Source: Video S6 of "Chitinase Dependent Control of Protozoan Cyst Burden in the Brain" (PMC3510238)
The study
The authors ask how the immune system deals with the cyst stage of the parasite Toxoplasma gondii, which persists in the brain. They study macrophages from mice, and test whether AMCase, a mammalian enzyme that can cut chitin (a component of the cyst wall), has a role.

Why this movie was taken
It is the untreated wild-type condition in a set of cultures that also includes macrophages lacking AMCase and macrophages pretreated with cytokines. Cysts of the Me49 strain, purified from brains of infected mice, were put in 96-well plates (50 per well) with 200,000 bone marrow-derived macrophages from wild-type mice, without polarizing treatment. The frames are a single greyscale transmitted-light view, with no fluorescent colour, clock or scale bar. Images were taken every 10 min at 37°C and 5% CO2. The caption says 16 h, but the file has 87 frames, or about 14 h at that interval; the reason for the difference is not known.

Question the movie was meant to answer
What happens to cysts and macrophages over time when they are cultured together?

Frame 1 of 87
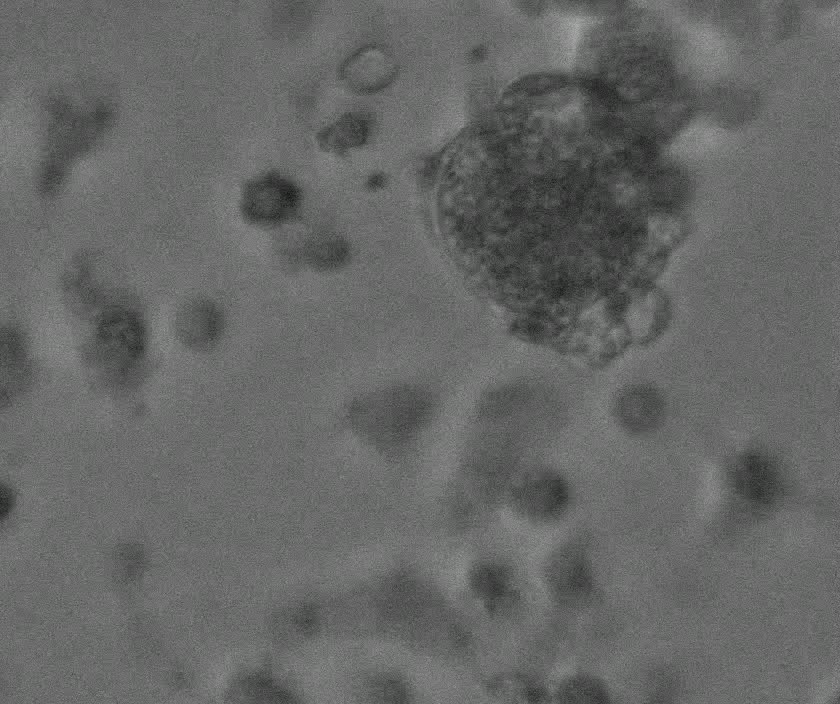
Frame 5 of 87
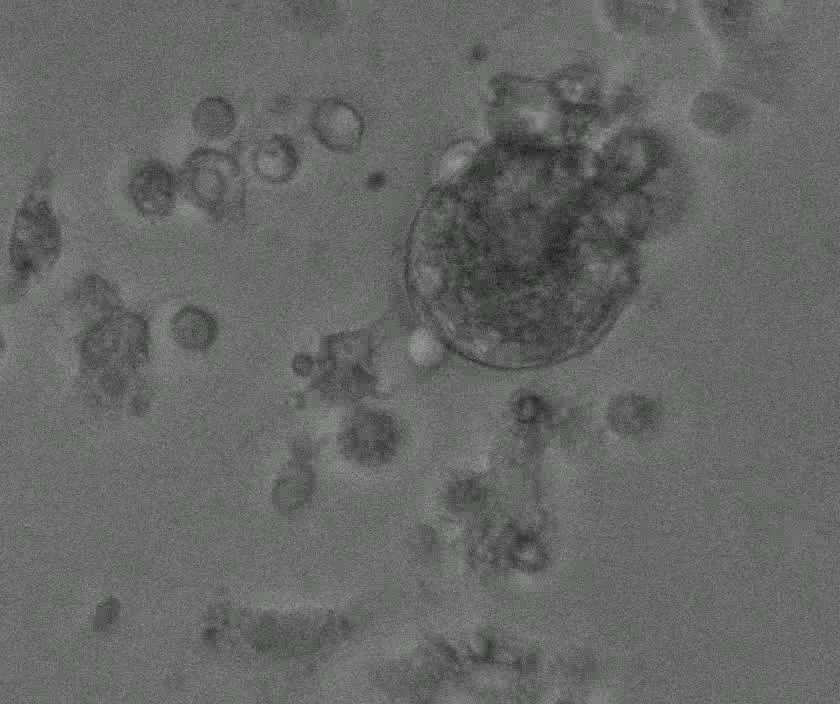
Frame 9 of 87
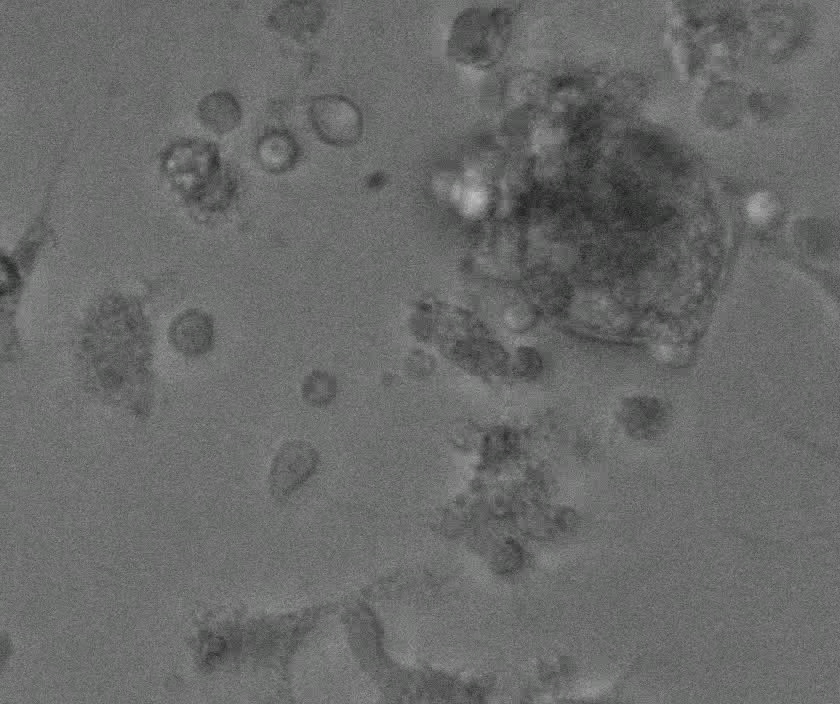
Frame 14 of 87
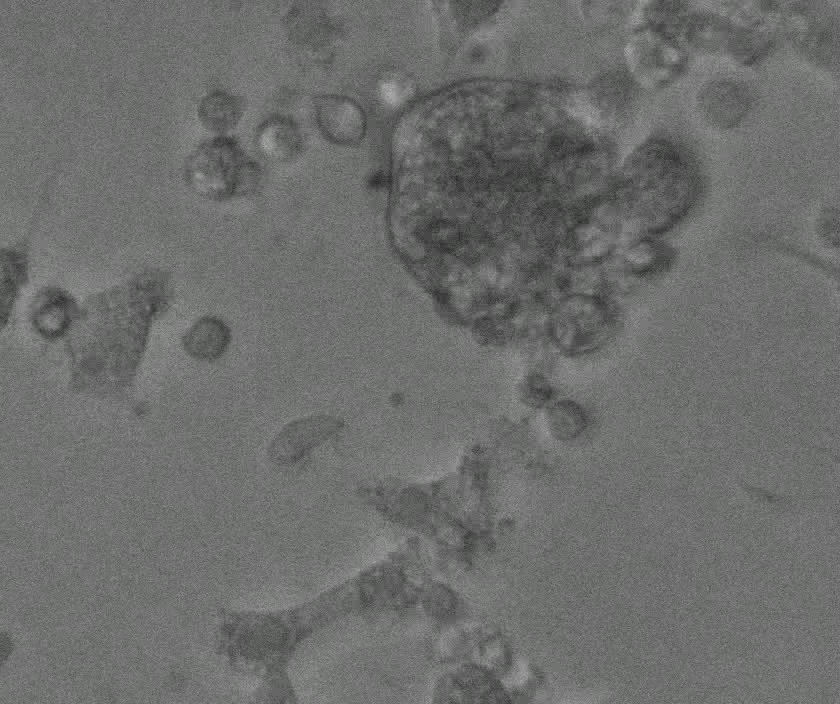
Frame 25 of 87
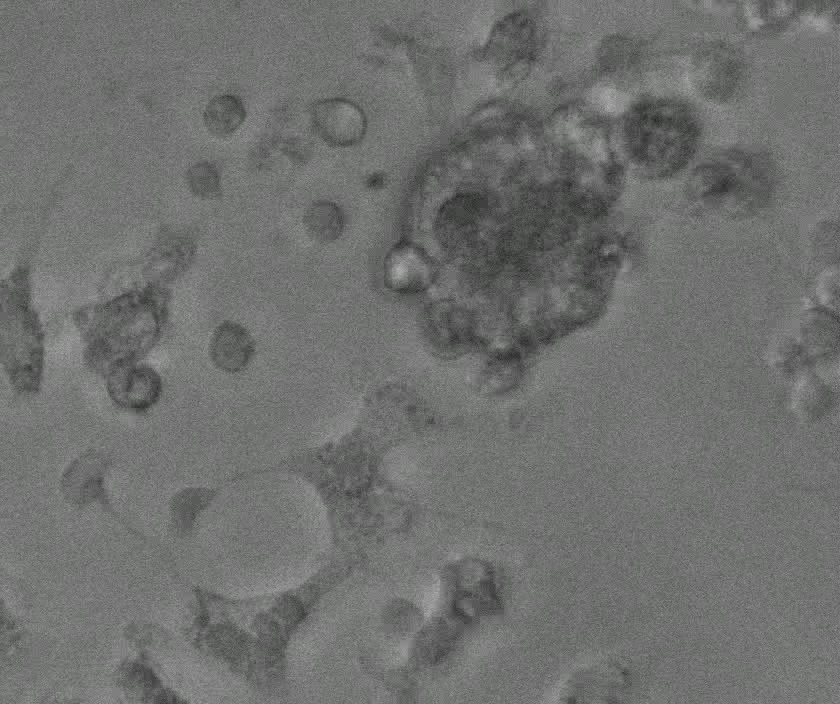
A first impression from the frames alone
The cyst shrinks and pales for hours while it still looks enclosed, so loss may start before visible rupture. Seen: the dense, wide granular body of frames 1-14 becomes steadily smaller and paler by frames 37-42. The notes measured it nearly 30% narrower, passing about 80% of background light instead of 68%. It rounds up again after being stretched (frames 40-42), but neither size nor density recovers. No burst or spill of bradyzoites is seen. Inference: contents may leak or be removed through small wall lesions, or be compacted under load, rather than being released in one rupture. Pure flattening would pale the body but widen it. The AMCase-deficient companion cyst also narrows, so shrinkage may be separate from the final AMCase-related loss of the core.

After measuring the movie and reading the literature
Attacked parasite cyst shrinks before it breaks up
One Toxoplasma cyst attacked by mouse macrophages becomes about a quarter narrower over some six hours while still looking whole, but the paling seen with it also occurs without macrophages, so early loss of its contents is not shown.

Toxoplasma persists in brain as cysts packed with bradyzoites. The source paper shows macrophages clustering on cysts, pulling at the wall and destroying them with help from AMCase. The first reader saw the cyst in the wild-type movie become smaller and paler before visible rupture and suggested that loss starts early.

The key limit comes first: this cyst has no content marker, and the one wild-type red cyst (S10) does not clearly shrink before it loses its parasites. Leakage and compaction cannot be told apart in this movie.

The narrowing is real. Outlines fitted by eye fall by about a quarter between frames 2-5 and 38-44. An automatic mask contaminated by attached cells gives 15%. The cyst is round again near frame 40 but still small. No sudden spill is visible, but macrophages cover much of the rim.

The paling is real in the pixels and is not a display artefact, but it is not evidence of loss. The macrophage-free cyst in S2 pales too while its width stays at about 70 px. That control is one, much smaller, cyst. Integrated density falls more here than in S2, so some real loss remains possible.

Narrowing occurs in 3 of 4 other macrophage movies: S4, S7 and S11, more mildly. Two of these are AMCase-null, so AMCase is not required in those two cysts. In S11 the red body narrows by 4-7% at three thresholds after correction for green bleed-through. Total red falls 7% over the movie, but not during the later span when most narrowing occurs. That is one of two red cysts. In S10, red is nearly flat for frames 2-7 and then drops by about three quarters by frame 12, with no consistent earlier shrinkage. It argues against a universal slow leak but does not support a universal compaction phase.

My best reading is that macrophage contact compacts, dewaters or reshapes cysts before break-up. The mechanism is untested, and geometry or a local breach remain serious rivals. The breach has a precedent in the source: Fig. S3 shows bradyzoites leaving a still-round cyst in brain tissue at the site of macrophage attachment. Fig. 6H compares cyst area only in vivo; Figs 3, 4, 5 and S7 plot no in vitro size course. The nearest other paper opened describes T-cell-initiated cyst deterioration with phagocyte entry in tissue. What is left as new is modest: narrowing before break-up, also without AMCase. It needs z-stacks of red cysts, a permeability probe, actomyosin inhibition and size-matched cysts alone.

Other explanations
1. Local breach with gradual removal of bradyzoites while the cyst still looks round (the first reader's leakage idea). About 0.25. For: source Fig. S3 shows, in brain tissue, bradyzoites leaving a large round cyst at the point of macrophage attachment; extra bright-field loss here over S2. Against: in S10 corrected red is nearly flat over frames 2-7 (1908 -> 1840 thousand, -4%), then falls to 1597, 1463, 893, 590, 432 by frame 12, so that cyst shows a late rapid phase rather than a slow leak. But S10 did not clearly shrink, so it does not represent this cyst.
2. Geometry: rotation or reshaping of a non-spherical cyst, settling, focus, cells hiding the rim. About 0.2 for the narrowing; the likeliest main cause of the paling. For: drift and tumbling, frame 1 focus, paling in S2. Against: both axes small at frames 39-40 (188x168, 178x170 px fitted).
3. Macrophage-independent osmotic or death-related shrinkage: about 0.05. Against: S2 constant, though one cyst and much smaller.
4. Flattening: would widen the projection. Illumination drift: rejected.

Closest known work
PMC3510238 (source; passages and figures opened): same system; reports pulling, AMCase-dependent lysis and, in Fig. S3, escape from a round cyst. Left as new: narrowing before break-up, in AMCase-null cultures too.
PMC7159899 (passages opened): nearest other paper. CD8 T cells penetrate cysts, cysts deteriorate, microglia and macrophages accumulate around and within and destroy them. Same: cyst deterioration with phagocytes. Differs: T-cell initiated, tissue, no size time course in the passages read.
PMC11074326 (passages opened): CST1 glycosylation affects wall rigidity; no macrophage load.
PMC6698940: attempted, not available. PMC3873430, PMC6751312: search openings only.

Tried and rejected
Unfiltered threshold segmentation: includes macrophages. Opening mask: fine for S2, contaminated in S6; in S7 it includes the macrophage collar and shows no narrowing (281 -> 287 px); in S4 it merges neighbours. Hand ellipses therefore carry S4, S6 and S7. Misplaced ellipses dropped: a check frame 34; a check S2 frame 2. S2 ellipses were drawn at a fixed size, so S2 width rests on the automatic mask only (one batch, frames 31-36, mis-segmented at 54 px). S4 frames 1-3 not used as baseline (stretched). S10 Otsu narrowing (132 -> 124-126 px) not kept: not reproduced at the 30% level or fixed threshold. S10 red drop from frame 1 to 2 not read as leakage: green drops about 17% too. Green bleed as the cause of S11 narrowing: rejected, slope 0.022-0.034 and the result persists after correction. Paling as a content measure: rejected by S2.

